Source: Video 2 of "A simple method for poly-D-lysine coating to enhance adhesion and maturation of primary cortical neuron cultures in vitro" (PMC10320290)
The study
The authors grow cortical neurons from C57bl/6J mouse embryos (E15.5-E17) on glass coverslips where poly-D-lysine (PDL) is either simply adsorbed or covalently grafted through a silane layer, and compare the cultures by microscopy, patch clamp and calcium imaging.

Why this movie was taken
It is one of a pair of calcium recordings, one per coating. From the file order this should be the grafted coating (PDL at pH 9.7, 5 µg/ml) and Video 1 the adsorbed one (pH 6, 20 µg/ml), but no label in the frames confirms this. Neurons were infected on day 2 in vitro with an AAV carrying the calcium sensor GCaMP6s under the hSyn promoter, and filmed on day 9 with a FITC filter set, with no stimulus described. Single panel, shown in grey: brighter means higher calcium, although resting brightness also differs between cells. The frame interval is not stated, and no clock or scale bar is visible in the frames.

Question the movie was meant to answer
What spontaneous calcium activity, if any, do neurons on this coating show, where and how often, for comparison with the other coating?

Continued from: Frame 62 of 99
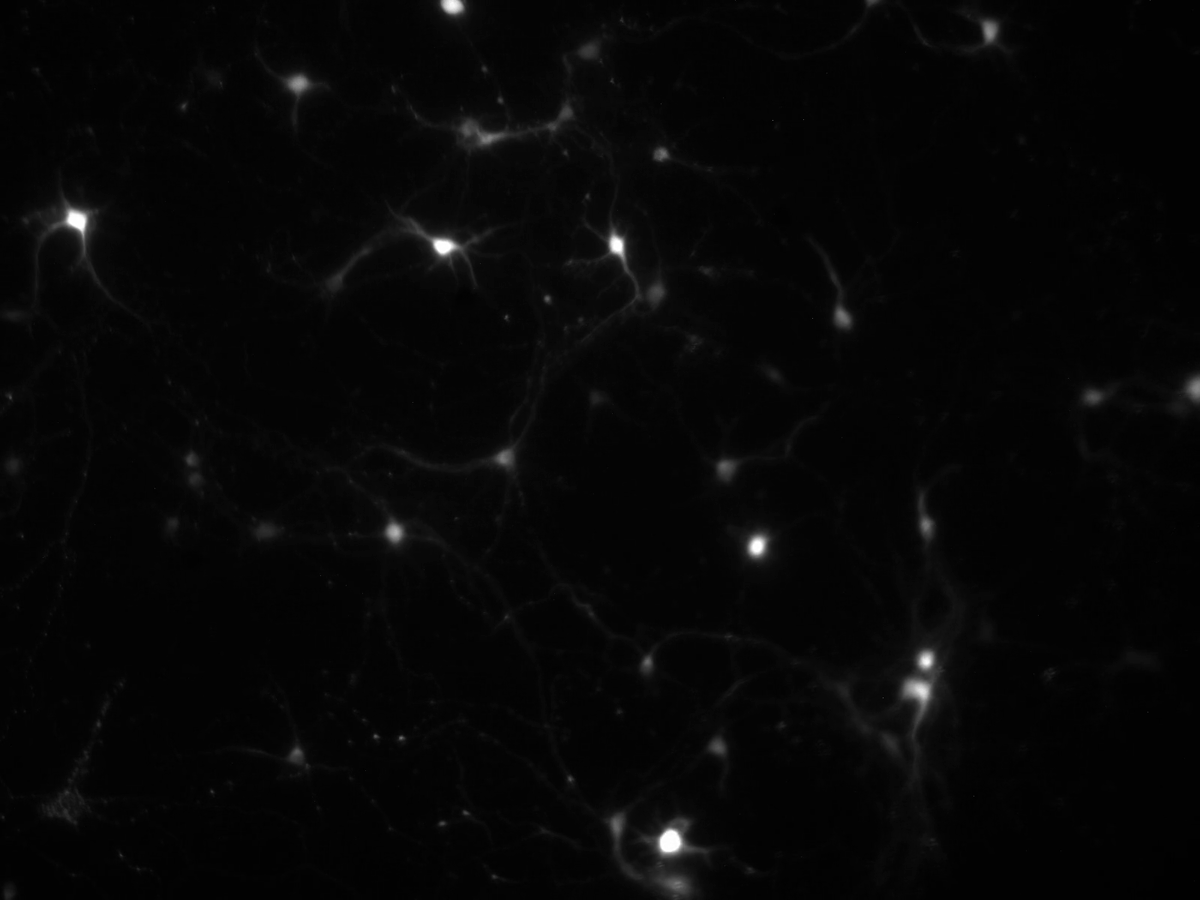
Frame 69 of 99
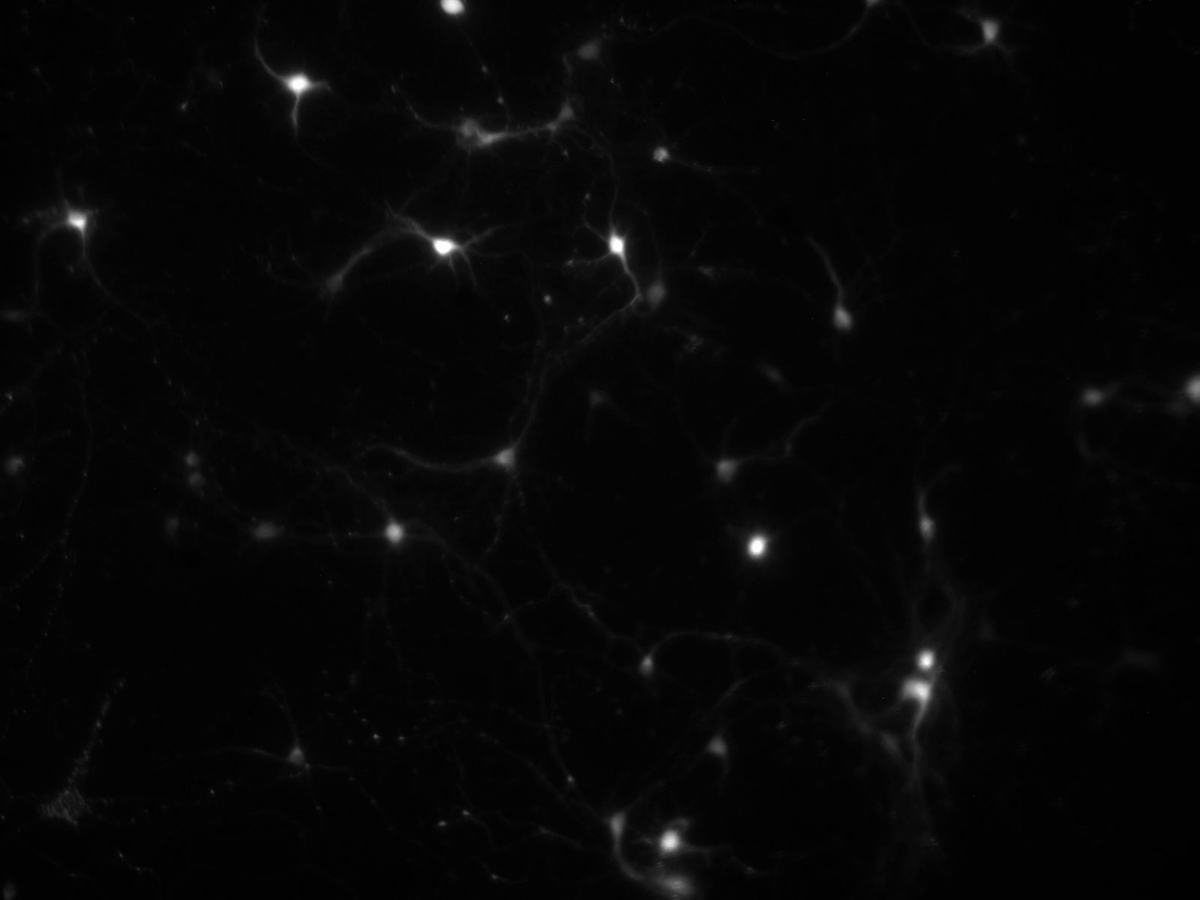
The small upper-left neuron becomes active again, with several weaker rises around its first one. Its soma and short neurites brighten at frames 64–65, fall back by frame 68, then brighten more strongly at frame 69, with the curved upper neurite filling with signal. This fits a small group of spikes followed by a larger burst. The cell had been falling toward rest, so this is new calcium entry.

Near the first rise, a dim soma at the left edge gains modest signal by frame 65 and keeps it, the far-left neuron's fading dendrites brighten slightly at frame 65, and the small upper-centre neuron and the upper soma of the pair rise weakly around frames 63–64. Shared input is possible, but these weak, staggered gains cannot show it. The far-left neuron is fading at frame 69 and does not follow the stronger rise, so its coupling with the upper-left cell is at best unreliable.

The bottom neuron's somatic glare shrinks steadily, so its long bright phase was reversible calcium loading. The tiny lower-left spot that had brightened fades without a somatic response. Activity remains local.

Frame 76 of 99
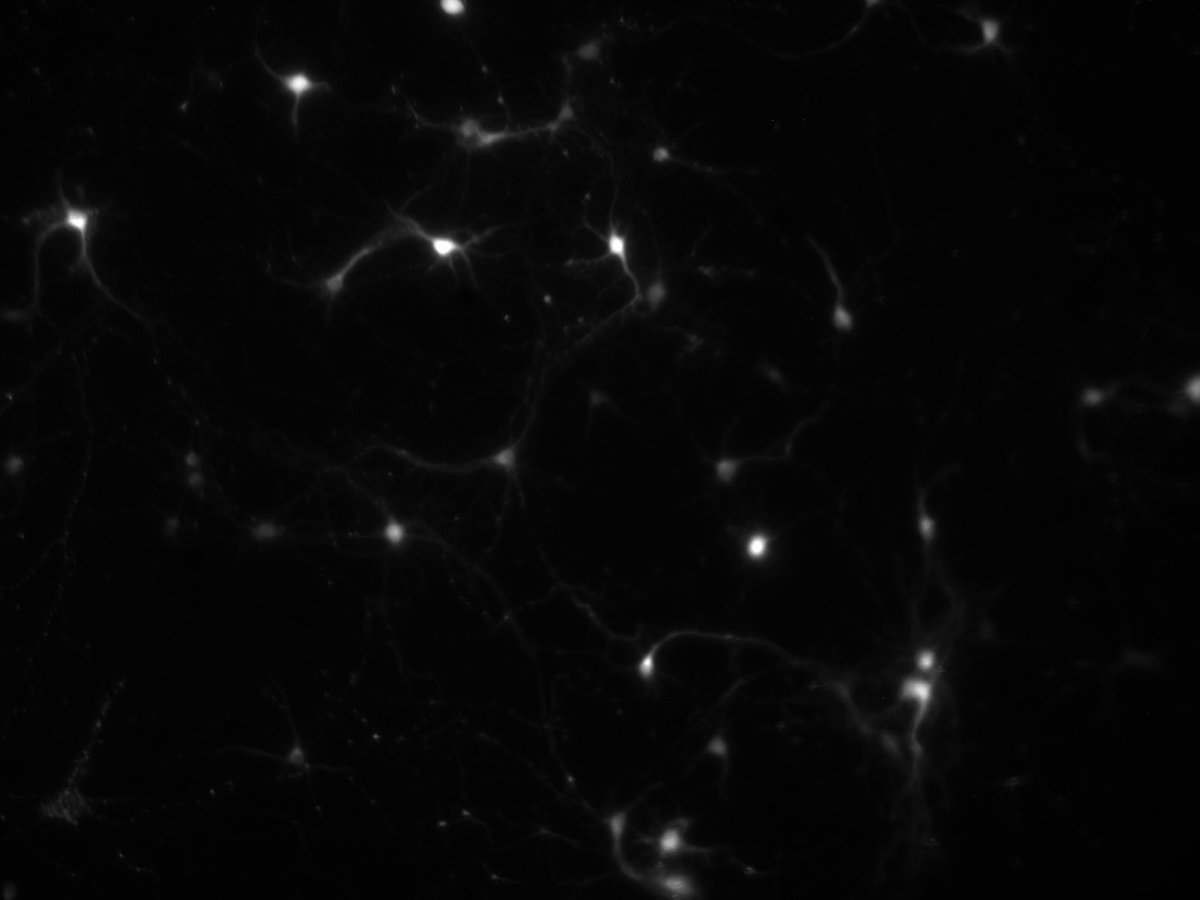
Three neurons become active within a few frames of each other, comparable to the grouping around frame 13, while most of the labelled network stays quiet. A previously dim neuron in the lower centre starts to brighten around frames 73–74. By frame 76 its soma is very bright and its long process, arching toward the pair, has filled with signal, as expected if a spike train carries calcium entry into the neurite. The somata of the pair do not brighten in return, although a small swelling on the process descending from them lights up from frame 73 and strengthens to frame 76, which may be local calcium entry.

The far-left neuron gains modest signal at frame 73, then its soma and dendrites rise more strongly at frame 75, which suggests a few spikes followed by a larger burst. The small soma beside the bright multipolar neuron and the process between them brighten from frame 75, most clearly at frame 76.

Shared or relayed input could link these rises, but chance remains possible. The small upper-left neuron brightens to about frame 71 and then fades, so it does not join this group, and this is not a network burst.

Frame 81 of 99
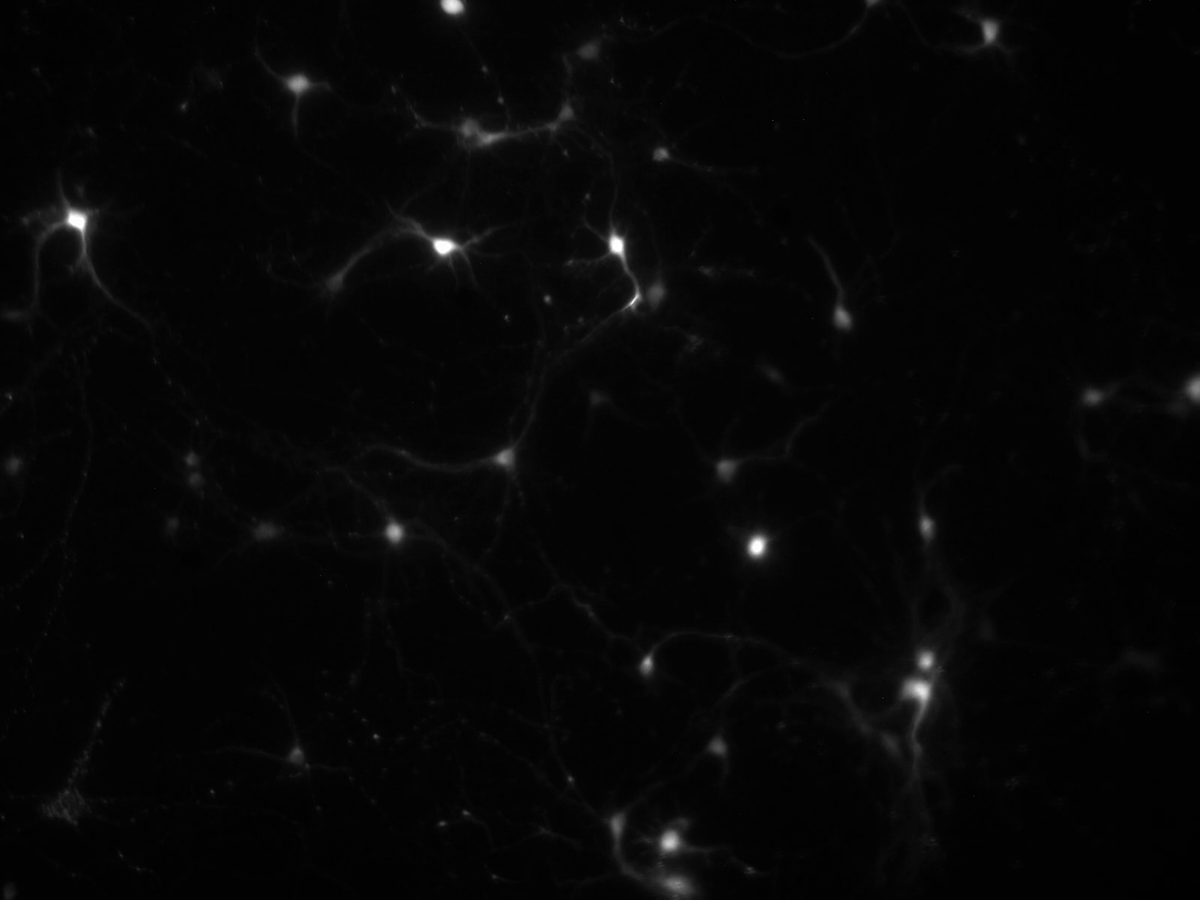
The group of active neurons gains one more member and then breaks up as each cell recovers on its own schedule. The bottom neuron brightens abruptly at frame 77 and fades at once, a brief burst, in the same frame that the lower-centre neuron and the small soma beside the bright multipolar neuron reach their peaks. Those two then lose signal in soma and process, as expected once spiking ends. The far-left neuron instead brightens again at frame 78, filling its dendrites, with a smaller rebound at frame 81, resuming its pattern of bursts about three frames apart. Four cells active within about five frames allow weak shared drive, but their staggered courses are not a synchronous burst.

A different, local signal appears at frame 77, where the process descending from the bright central soma bends to meet the triangular neuron's ascending process. It persists to frame 81, staying fixed along the process, with only a slight gain in the stretch leading back to the soma. Local calcium entry, perhaps from clustered synaptic input, is possible. The soma is saturated and could hide spiking, and a bright particle lodged there is not yet excluded.

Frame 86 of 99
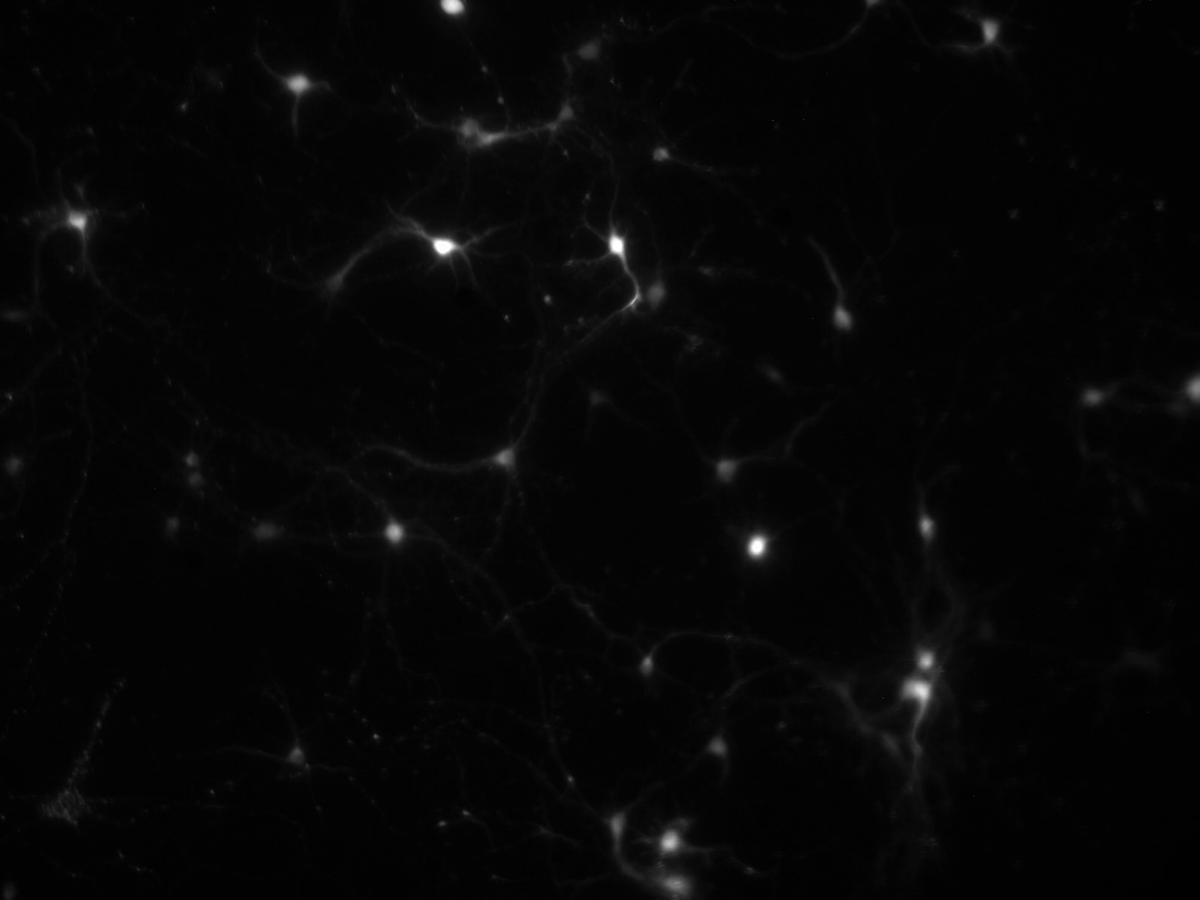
The network is mostly recovering, led by the far-left neuron, which clears the calcium from its latest bursts. Its descending dendrites lose much of their signal by frame 82 and are near rest by frame 84, while the soma keeps falling through frame 86, well below saturation. Thin processes again lead the decline, as their higher surface-to-volume ratio would predict. The fall in the soma suggests that spiking has stopped, leaving pumps, exchangers and slow GCaMP6s unbinding to set the remaining decay. The lower-centre neuron's soma also falls back to its dim level.

The small upper-left neuron interrupts this with a weak whole-cell rise: soma and neurites brighten modestly at frame 82, hold to frame 84 and then fade, as expected for a few spikes. No other labelled cell follows it clearly, and the far-left neuron is declining at the time.

The local signal at the bend below the bright central soma peaks at about frame 82, then weakens but persists. Partial fading fits calcium clearing, though a particle leaving focus could do the same, so its origin remains open.

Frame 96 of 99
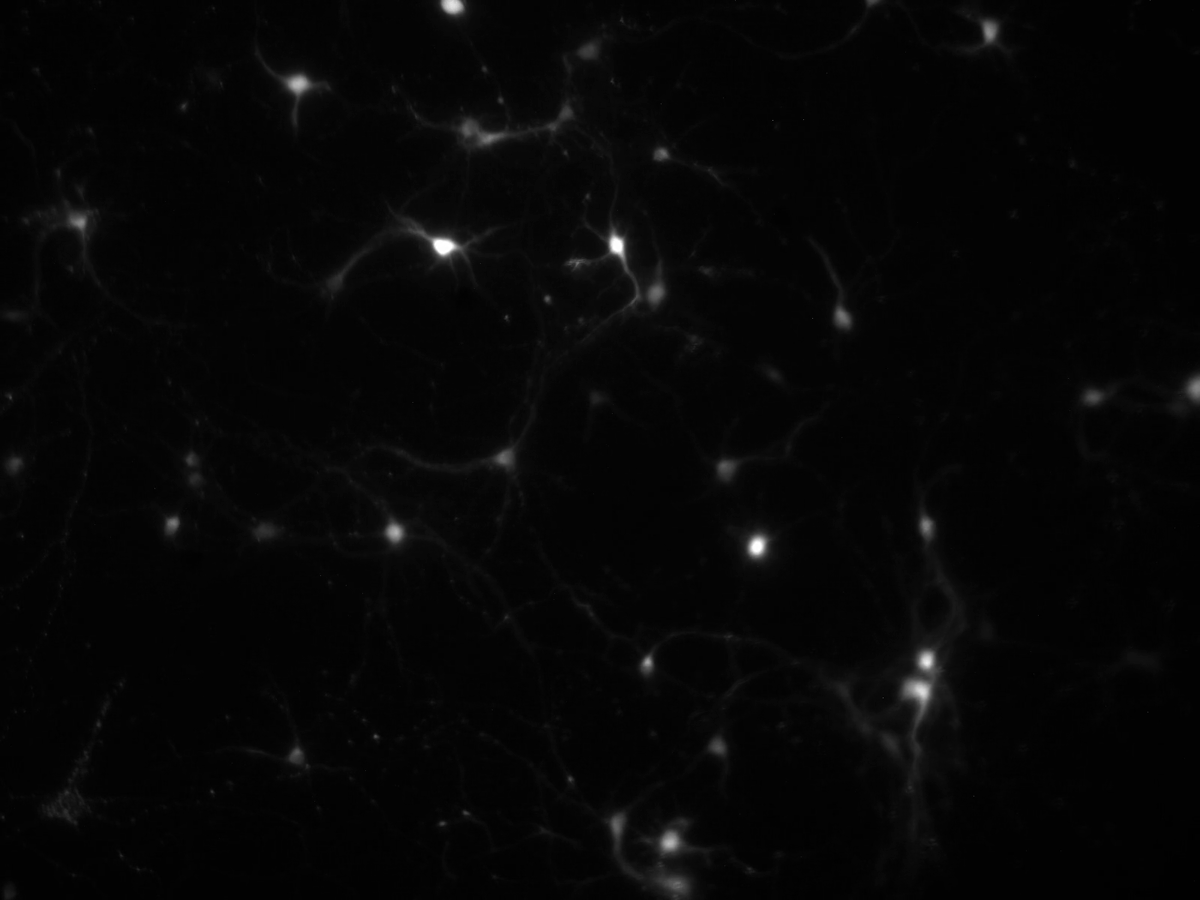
Several neurons become weakly active one after another, the largest number in any stretch so far, while the far-left neuron finishes recovering. The small spindle-shaped soma above the pair brightens to a peak at about frame 91 and fades. A dim soma at the left edge gains signal from about frame 88, and another in the lower left brightens steadily from frame 90 and stays bright. The soma next to the bend in the central neuron's process rises from frame 89 or 90. A small triangular neuron at the lower left fires briefly at frame 93, lighting its leftward process with the soma, and the bright multipolar neuron's glare grows at the same time. By frame 96 the small upper-left neuron and the upper soma of the pair, with its looping processes, are brightening. Weak shared drive is possible, but the onsets spread over about eight frames, so this is not a network burst.

In the bright central neuron, calcium appears to shift between branches. The signal at the bend rises a second time at frames 88–89, which favours calcium over a lodged particle, then fades; a short branched process on the other side lights up abruptly at frame 93. Branch-specific synaptic input is possible, but the saturated soma could hide spiking.

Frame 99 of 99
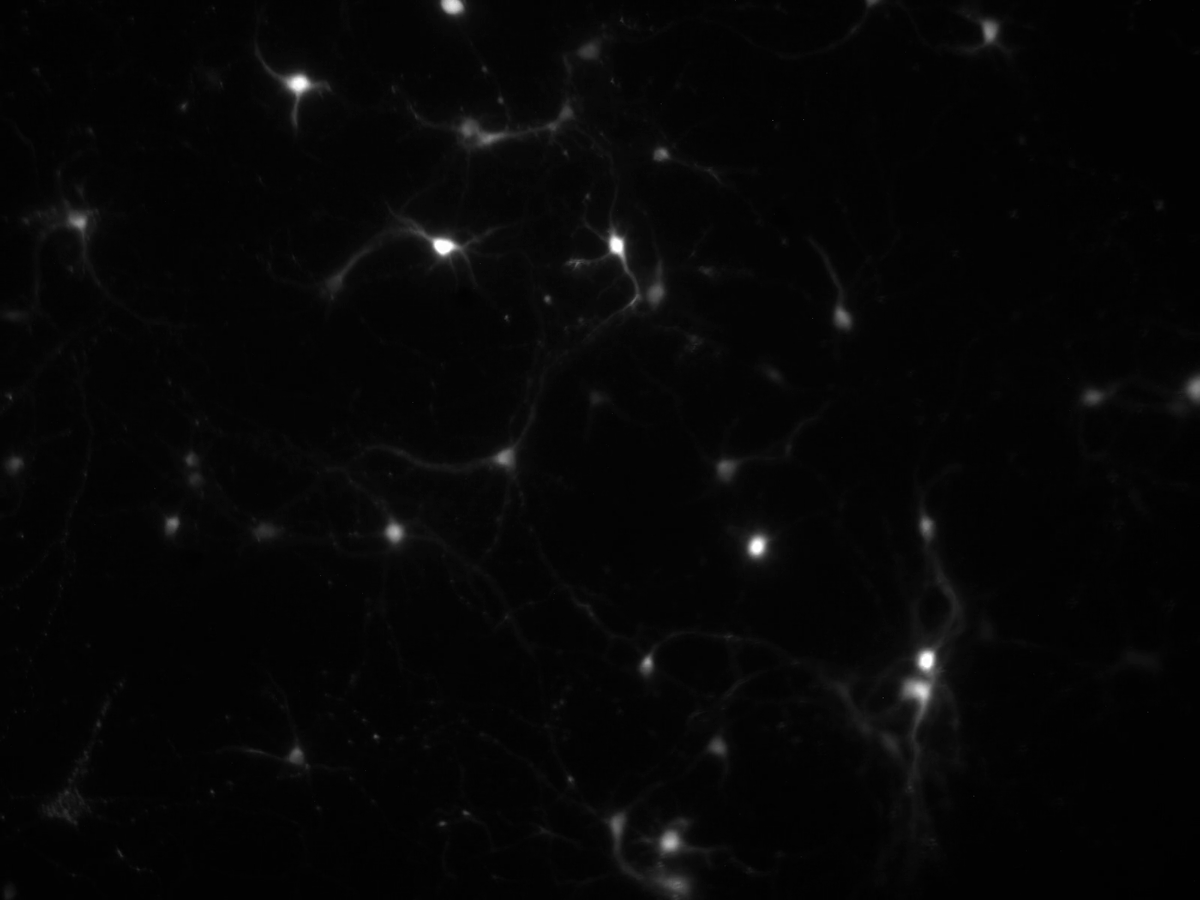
The movie ends with several neurons firing within a few frames. The small upper-left neuron continues a rise begun at frame 96: its soma and neurites, most clearly the curved upper one, brighten at each step to frame 98 and stay lit, as expected for spikes invading the neurites. The upper soma of the pair rises over the same frames, with a brief dip at frame 98, along with its looping processes; its partner changes little. The small triangular neuron at the lower left fires again at frame 97 and fades, and the central triangular neuron gains modest signal at frames 97–98. The far-left neuron stays dim. Four cells active together make shared input possible, but most of the network does not join.

Over the whole recording, many neurons fire, some repeatedly and irregularly, and recover between events; small groups sometimes overlap but no network-wide burst appears. These cells can therefore fire and clear calcium, but synchrony among the labelled neurons is not established, perhaps because the culture is sparse or its synapses immature. The round, nearly neurite-free cell shows no clear transient, though its saturated soma could hide one. Without a frame interval, firing rate cannot be given, and one field cannot show a coating effect.

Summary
These neurons turn spikes into calcium entry, which GCaMP6s reports; pumps, exchangers and slow sensor unbinding then shape the decay. In the clearest events, soma and neurites brighten together, as expected if spikes invade the dendrites.

The far-left neuron fired in clusters: bursts two to four frames apart at about frames 11, 13, 16, 19 and 23, again at 50–60 and at 73–81, with single bursts at 38 and, weakly, 65. The small upper-left neuron rose around frames 34–35, 40, 49, 65, 69–71, 82 and 96–98, more weakly at 18, and the small upper-centre neuron at 12–13 and 44–46. The bottom neuron fired around frames 10, 22, 57–59 and 77, the triangular neuron at 13, 34, 52 and 56, and the lower-centre neuron at 74–77. Many others had one or two weaker rises, especially after frame 87. The quietest stretches were about frames 24–29, 60–62 and 83–87. No burst recruited the visible network.

Frame 1 is almost certainly out of sequence. Many cells change between frames 1 and 2 faster than their usual decay; frame 1 most closely resembles frame 99, down to the level of slowly dimming cells and the lit branch of the central neuron. The companion movie has the same fault. That step is not activity.

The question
The movie answers this partly. Neurons on this coating show spontaneous, recurrent, mostly whole-cell calcium transients, seen clearly at frames 11, 13, 19, 38, 40, 46, 50, 57 and 76. A few cells supply most of the large events, but about half of the bright sites change detectably at least once (24 of 43 sites, about 73 rises in 98 frames, counting some neurite sites). The most active cell had about 14 bursts. Small groups overlap at frames 12–14, 55–57, 73–78 and 96–98. The far-left and upper-left cells, the most often paired, coincide no more than chance predicts (4 of 11 upper-left rises within a frame of a far-left one, 4.6 expected), so visible activity is largely asynchronous. In dense mouse cortical cultures bursting is usual after one week, but sparse cultures may differ [PMC8516856]. Isolated spikes are often missed by GCaMP6s in population imaging [PMC8060029], so steady cells are not necessarily silent.

The same count in the companion movie gives fewer active sites (8 of 63) and about 12 rises, so that field looks quieter. With one field per coating, unknown frame intervals, saturated somata and coatings inferred only from file order, this does not establish a coating effect.

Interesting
1. The far-left neuron's dendrites repeatedly dim before its soma. After its last bursts the dendrites decay with a time constant of about one frame and the soma about six, even after the soma has left saturation. Thin processes probably clear calcium faster, though nuclear or slow somatic signal could contribute. I am fairly sure of the difference, less of the cause. Patch-evoked spike trains at lower exposure, with exchangers or pumps blocked, would test it.

2. The two touching somata of the pair can fire separately: the upper cell and its loops peak at frames 19–20, whereas the partner rises from frame 30 to about 35 while the upper cell declines. Both rise between frames 12 and 20, though glare may contribute, so they are not consistently opposed. Weak coupling or chance both fit. Confidence is low. Paired recordings, with GABA-A receptors blocked, would distinguish these.

3. The bright central neuron shows branch signals: the bend brightens at frame 77, again at frame 89, and a branch on the other side lights at frame 93. The second rise makes a lodged particle unlikely. Local synaptic input is possible, but the soma is saturated and brightens very slightly with the bend, so hidden whole-cell firing is as plausible. Confidence is low. Faster unsaturated imaging with tetrodotoxin, then glutamate receptor blockers, would separate them.

